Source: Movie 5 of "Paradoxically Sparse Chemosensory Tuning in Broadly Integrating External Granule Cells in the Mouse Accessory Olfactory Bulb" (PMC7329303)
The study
The authors use two-photon GCaMP6f calcium imaging and electrophysiology to study how mitral cells and interneurons, including external granule cells (EGCs), of the accessory olfactory bulb respond to chemosensory input.

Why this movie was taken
It is part of a check of how the calcium sensor reports electrical activity in different cell types; a companion movie shows a mitral cell. A Cort+ EGC (Cort-T2A-Cre mouse) expressing GCaMP6f (brighter when calcium rises) is held in whole-cell voltage clamp in an acute slice from an adult mouse at 28-30°C. The protocol starts at -70 mV, followed by 2 ms pulses to 0 mV at 20 Hz for 10 s; pulse timing is not marked on the plot. The main panel draws the fluorescence change (dF/F, blue line) against time in seconds (axis 0-40 s); the small inset at top right appears to be the cell image, scale bar 10 µm, its colours not explained. Imaging was at 30 frames per second; playback is labelled 4x speed.

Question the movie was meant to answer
How does the GCaMP6f signal of an EGC behave over time when a train of depolarizing pulses is applied?

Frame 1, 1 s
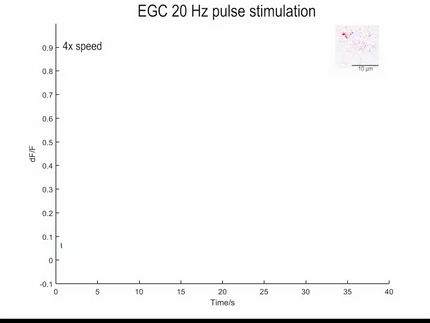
An external granule cell (EGC) is an inhibitory interneuron of the accessory olfactory bulb that sits among the mitral cells, the neurons that carry vomeronasal signals onward. From other work, bulbar granule-type cells mostly lack a conventional axon; mitral cell glutamate excites their dendrites, which can release GABA back. Calcium entry through voltage-gated channels therefore links their electrical activity to inhibition, and GCaMP6f brightens as its calmodulin domain binds that calcium.

Here the patch pipette sets the voltage in place of synaptic input. Each 2 ms step to 0 mV stands in for a spike, probably opening calcium channels briefly, with much of the influx perhaps arriving as they close on repolarization. Pulses come every 50 ms, about 200 in all, faster than GCaMP6f usually decays, so calcium signals should sum. The test is how far the sensor rises, whether it holds a plateau while the train continues, and how fast buffering and extrusion clear the calcium afterwards.

For now the cell appears to be at rest, presumably clamped at -70 mV with calcium channels largely closed: under 1 s in, its dF/F is only about 0.05-0.07. That short stretch cannot separate a small baseline offset from noise, and it shows no response yet.

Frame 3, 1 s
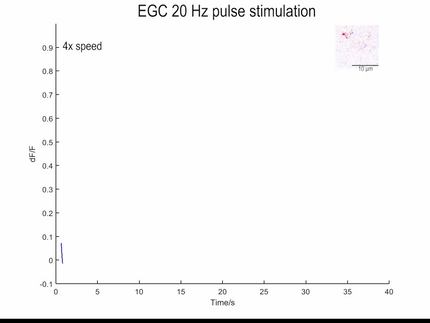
The EGC still appears to be at rest, with no sign that the pulse train has begun to load it with calcium. Its dF/F slips from about 0.07 to just below zero within 0.1-0.2 s, the opposite direction to a response. This weakens the idea of a steady positive offset in the earlier note.

A single drop this early could be noise from a small, dim cell, an effect of starting the recording, or the tail of a small calcium transient just before the trace begins, since GCaMP6f can dim over a few hundred milliseconds. Nothing here separates these, and one step cannot set the noise level. The soma shows no coherent brightening; the only clear change in the cell image is a compact spot, 1-2 µm across, away from the soma, with a short streak and a faint dimming beside it, present from the start. A real response should rise well beyond the resting scatter and persist.

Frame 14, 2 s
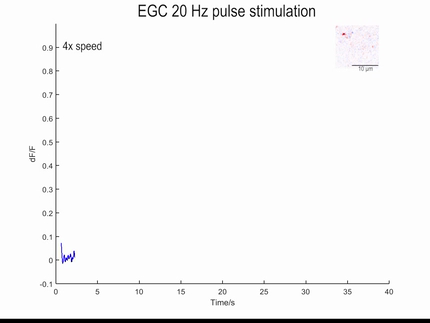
The EGC is still at resting calcium, and about 1.5 s of trace now gives a usable baseline: dF/F hovers between roughly -0.01 and 0.04 without a sustained climb. Had the train been running throughout, about 30 pulses would already have been delivered. The simplest reading is that the cell is still being held at -70 mV, though pulse timing is unmarked and weak calcium entry per pulse could also stay hidden.

Against this scatter of a few hundredths, the high first value looks like an outlier, perhaps a start-of-recording effect. The last upward flick, to about 0.04, is too brief to count as a response.

The small spot in the cell image persists while its side streak weakens. It is probably too small to be the soma, and since it does not track the trace, it is no evidence of evoked calcium entry.

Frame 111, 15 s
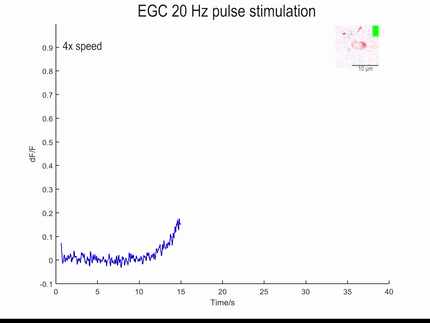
The EGC is now accumulating calcium, with a slow, accelerating response. Its dF/F stays near zero until almost 12 s, reaches about 0.07 by 13 s and about 0.17 by 15 s, well beyond the noise. A corner marker starts flashing at about 10.6 s, at the same moment as in the companion mitral cell movie, so it very probably flags the pulses. The earlier quiet stretch was then true baseline, and the first second or so, some 25 pulses, left little trace.

Each brief step therefore probably admits little calcium, with influx outpacing clearance so that the residue sums. The upward curve fits GCaMP6f's cooperative calcium binding (Hill coefficient about 2-3 for this sensor family, PMC5138832); saturating endogenous buffers or facilitating calcium entry could also contribute.

The small soma, about 6 µm long, brightens as a faint ring, and most strongly at the end from which a faint process leaves. Cytoplasm is probably thicker there, beside a sensor-poor nucleus. A separate thin, elongated structure brightens early too, already distinct when the soma is still faint; it may be a dendrite of this cell, though no link is visible. The old spot persists without following the response.

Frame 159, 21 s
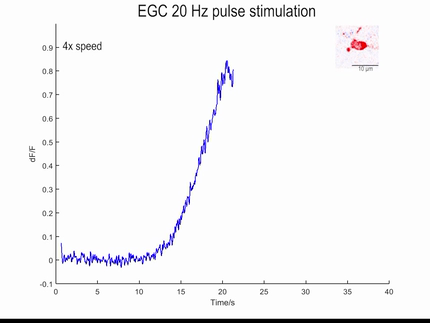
The EGC kept loading calcium for as long as the pulses lasted, then stopped climbing at about 20.5 s. Its dF/F rises from about 0.17 to a peak near 0.84, and the earlier acceleration gives way to a nearly steady climb of about 0.12-0.13 per second from 16 s. With no plateau before the peak, clearance apparently never caught up with influx. GCaMP6f probably still had range, since the mitral cell in the companion movie reached a dF/F of about 3.4.

The halt very probably marks the end of the train: the presumed pulse marker last flashes at about 20.6 s, 10 s after its first appearance. Its blinking in between perhaps reflects how brief pulses fall on the imaging frames. The dip to about 0.73 and rebound to 0.8 are within the scatter, so decay of the whole-cell signal is not yet established.

The soma now brightens strongly, brightest at one end, with a weaker interior that still fits a sensor-poor nucleus. A small round structure beside it brightens in step, and a faint process leaves the bright end, suggesting that calcium rises beyond the soma. The thin elongated structure ran ahead, passing half its peak near 15 s, about 2 s before the rest, and is already fading once the marker stops. That would fit a thin dendrite, whose high surface-to-volume ratio lets calcium load and clear quickly.

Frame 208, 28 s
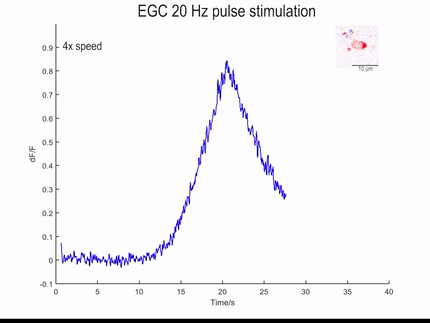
The EGC is now clearing its calcium load, slowly at the soma and at different speeds in its surroundings. From the 0.84 peak its dF/F falls to about 0.55 by 23 s, 0.4 by 25 s and 0.27 by 28 s, halving in roughly 4.5 s. The fall slows from about 0.1 to 0.05 per second, as expected when extrusion and uptake weaken with falling calcium. It starts as the presumed pulse marker stops, with the calcium channels probably closed again at -70 mV.

Sensor unbinding alone cannot set this pace: GCaMP6f halved in about 0.3 s after five spikes in hippocampal dendrites (PMC5138832), and the companion mitral cell, under the same protocol, halves in about 2 s. Slow pumping, added buffering (including by GCaMP itself), or calcium returned from mitochondria could. In main-bulb granule cell spines, extrusion is sluggish and buffering not unusually strong (PMC7701096), so weak pumping is plausible. Such slow clearance also helps explain why pulses 50 ms apart summed for 10 s.

The thin elongated structure loses half its signal within about 1.5 s of the last pulse and is almost gone by 26 s, probably because a thin process empties faster than the soma. The small round neighbour instead lags, halving only near 27.5 s. The bright somatic end stays brightest but keeps the relation to the rest of the soma it had while loading, so thicker cytoplasm explains it better than slower local clearance.

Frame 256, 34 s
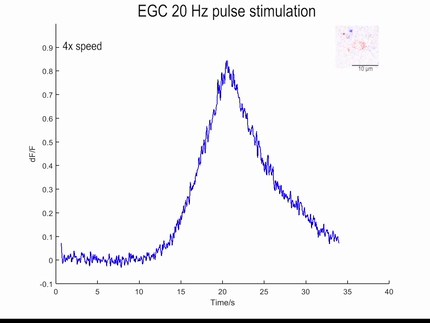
The EGC has now removed most of its calcium load and is nearing rest, though it is not fully there. Its dF/F falls from about 0.27 to 0.08, still above the few-hundredths baseline scatter some 13 s after the peak, so recovery outlasts the presumed 10 s train.

The signal halves about every 3-5 s throughout (0.84, 0.4, 0.2, then 0.1 by about 33 s). That near-exponential course fits clearance roughly proportional to the remaining calcium, probably slow pumps or exchangers working against buffers. Mitochondrial return often gives a plateau or slow tail in other cells, and none appears, which weakens that option. Because GCaMP6f responds cooperatively, residual calcium could be higher than this dim signal suggests.

The soma and its round neighbour fade almost into the background. The bright somatic end is still about three times brighter than the rest, the same ratio as during loading, so the soma is emptying evenly and there is little sign of local retention. In this clamped cell the fluorescence reports accumulated activity rather than individual pulses. That need not hold for every EGC: in another movie of the study, a cell-attached EGC jumps within short spike bursts and halves in about 1.5 s.

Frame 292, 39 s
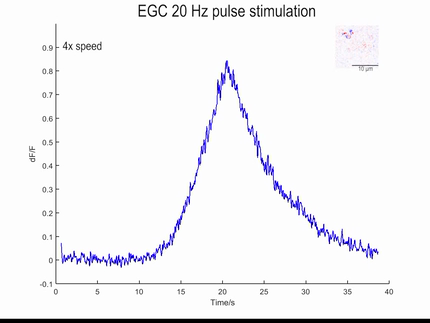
The EGC is finishing its recovery and has almost restored resting calcium. Its dF/F eases from about 0.08 to 0.03-0.04, dipping near zero around 38 s, so individual values now overlap the baseline scatter although the average still sits slightly above it. A brief flick to about 0.13 near 34.5 s does not persist and is no new calcium entry.

The fall is still roughly proportional to what remains, with no plateau, which keeps favouring steady, slow extrusion. Near-complete recovery also argues that the load was reversible calcium entry rather than a failing, leaky cell, and the flat 10 s baseline makes bleaching an unlikely cause of the decline.

The soma is barely distinguishable, but its faint residue keeps the pattern of the response, strongest at the same end and without a paired dark edge. It is therefore probably the last of the calcium load rather than the soma drifting. The persistent spot has a sustained dimming patch beside it, so that structure probably shifted on its own.

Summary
The external granule cell (EGC), an inhibitory interneuron, couples depolarization to calcium entry, presumably through voltage-gated channels, and GCaMP6f reports the balance between that influx and clearance. Under clamp, the cell sat at resting calcium for over 10 s, with dF/F scattered by a few hundredths around zero. A corner marker, which very probably flags the pulses, flashed from about 10.6 to 20.6 s. Calcium became detectable near 12 s, after some 25 pulses. The rise accelerated from about 0.07 at 13 s to 0.17 at 15 s, then became nearly steady and reached about 0.84 at 20.5 s without a plateau. The soma brightened most at one end, around a weaker interior, probably the nucleus. A small round neighbour, a faint process and a separate thin structure, perhaps dendrites, brightened too.

Calcium then fell smoothly as the marker stopped, probably because pumps or exchangers emptied the cell. The signal dropped to about 0.4 at 25 s, 0.27 at 28 s and 0.03-0.04 by 39 s, so recovery was nearly complete but took longer than the train. The thin structure cleared much faster than the soma, and the round neighbour more slowly.

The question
In this EGC, GCaMP6f responds slowly and cumulatively: it barely changes for the first second of the train, climbs until the train ends and decays over nearly 20 s, halving about every 3-5 s. The 2 s frame shows the baseline, the 21 s frame the rise and peak, and the 28 s and 39 s frames the recovery. No step from a single pulse can be resolved.

The movie answers the question clearly for this cell. The mitral cell in the companion movie, with its marker over the same interval, rises to about 3.4, nearly levels off and halves in about 2 s. A cell-attached EGC in another movie reaches about 5.4 during a spike burst and halves in about 1.5 s. The small, slow response here may therefore belong partly to this cell or to whole-cell recording. No current is shown, clamp steps are not natural spikes, and one cell cannot establish what is typical of EGCs.

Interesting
1. The rise curves upward. Constant influx with clearance as slow as the observed decay should bend toward a plateau. Cooperative GCaMP6f binding, with calcium clearing even more slowly than fluorescence, could explain this; facilitating influx or saturating buffers could too. The shape is clear, the cause uncertain. Recording calcium currents alongside a more linear dye would separate these.

2. Somatic clearance is slow and nearly exponential, but not in the cell-attached EGC. Weak extrusion, buffer added by sensor or pipette, or whole-cell rundown could explain it. I am confident of the slowness, not the mechanism. Image the same EGC before and after break-in, vary sensor level, and block pumps, sodium-calcium exchange or mitochondrial uptake in turn.

3. The thin structure passes half its peak about 2 s before the soma and halves within about 1.5 s of the last pulse. If it is a dendrite of this cell, calcium where GABA may be released would follow activity more closely than the soma suggests. Its identity is a guess, and display clipping may exaggerate the lead but not the fast fall. Filling the cell with dye and recording inhibition in connected mitral cells would test whether release follows the dendritic or the somatic time course.

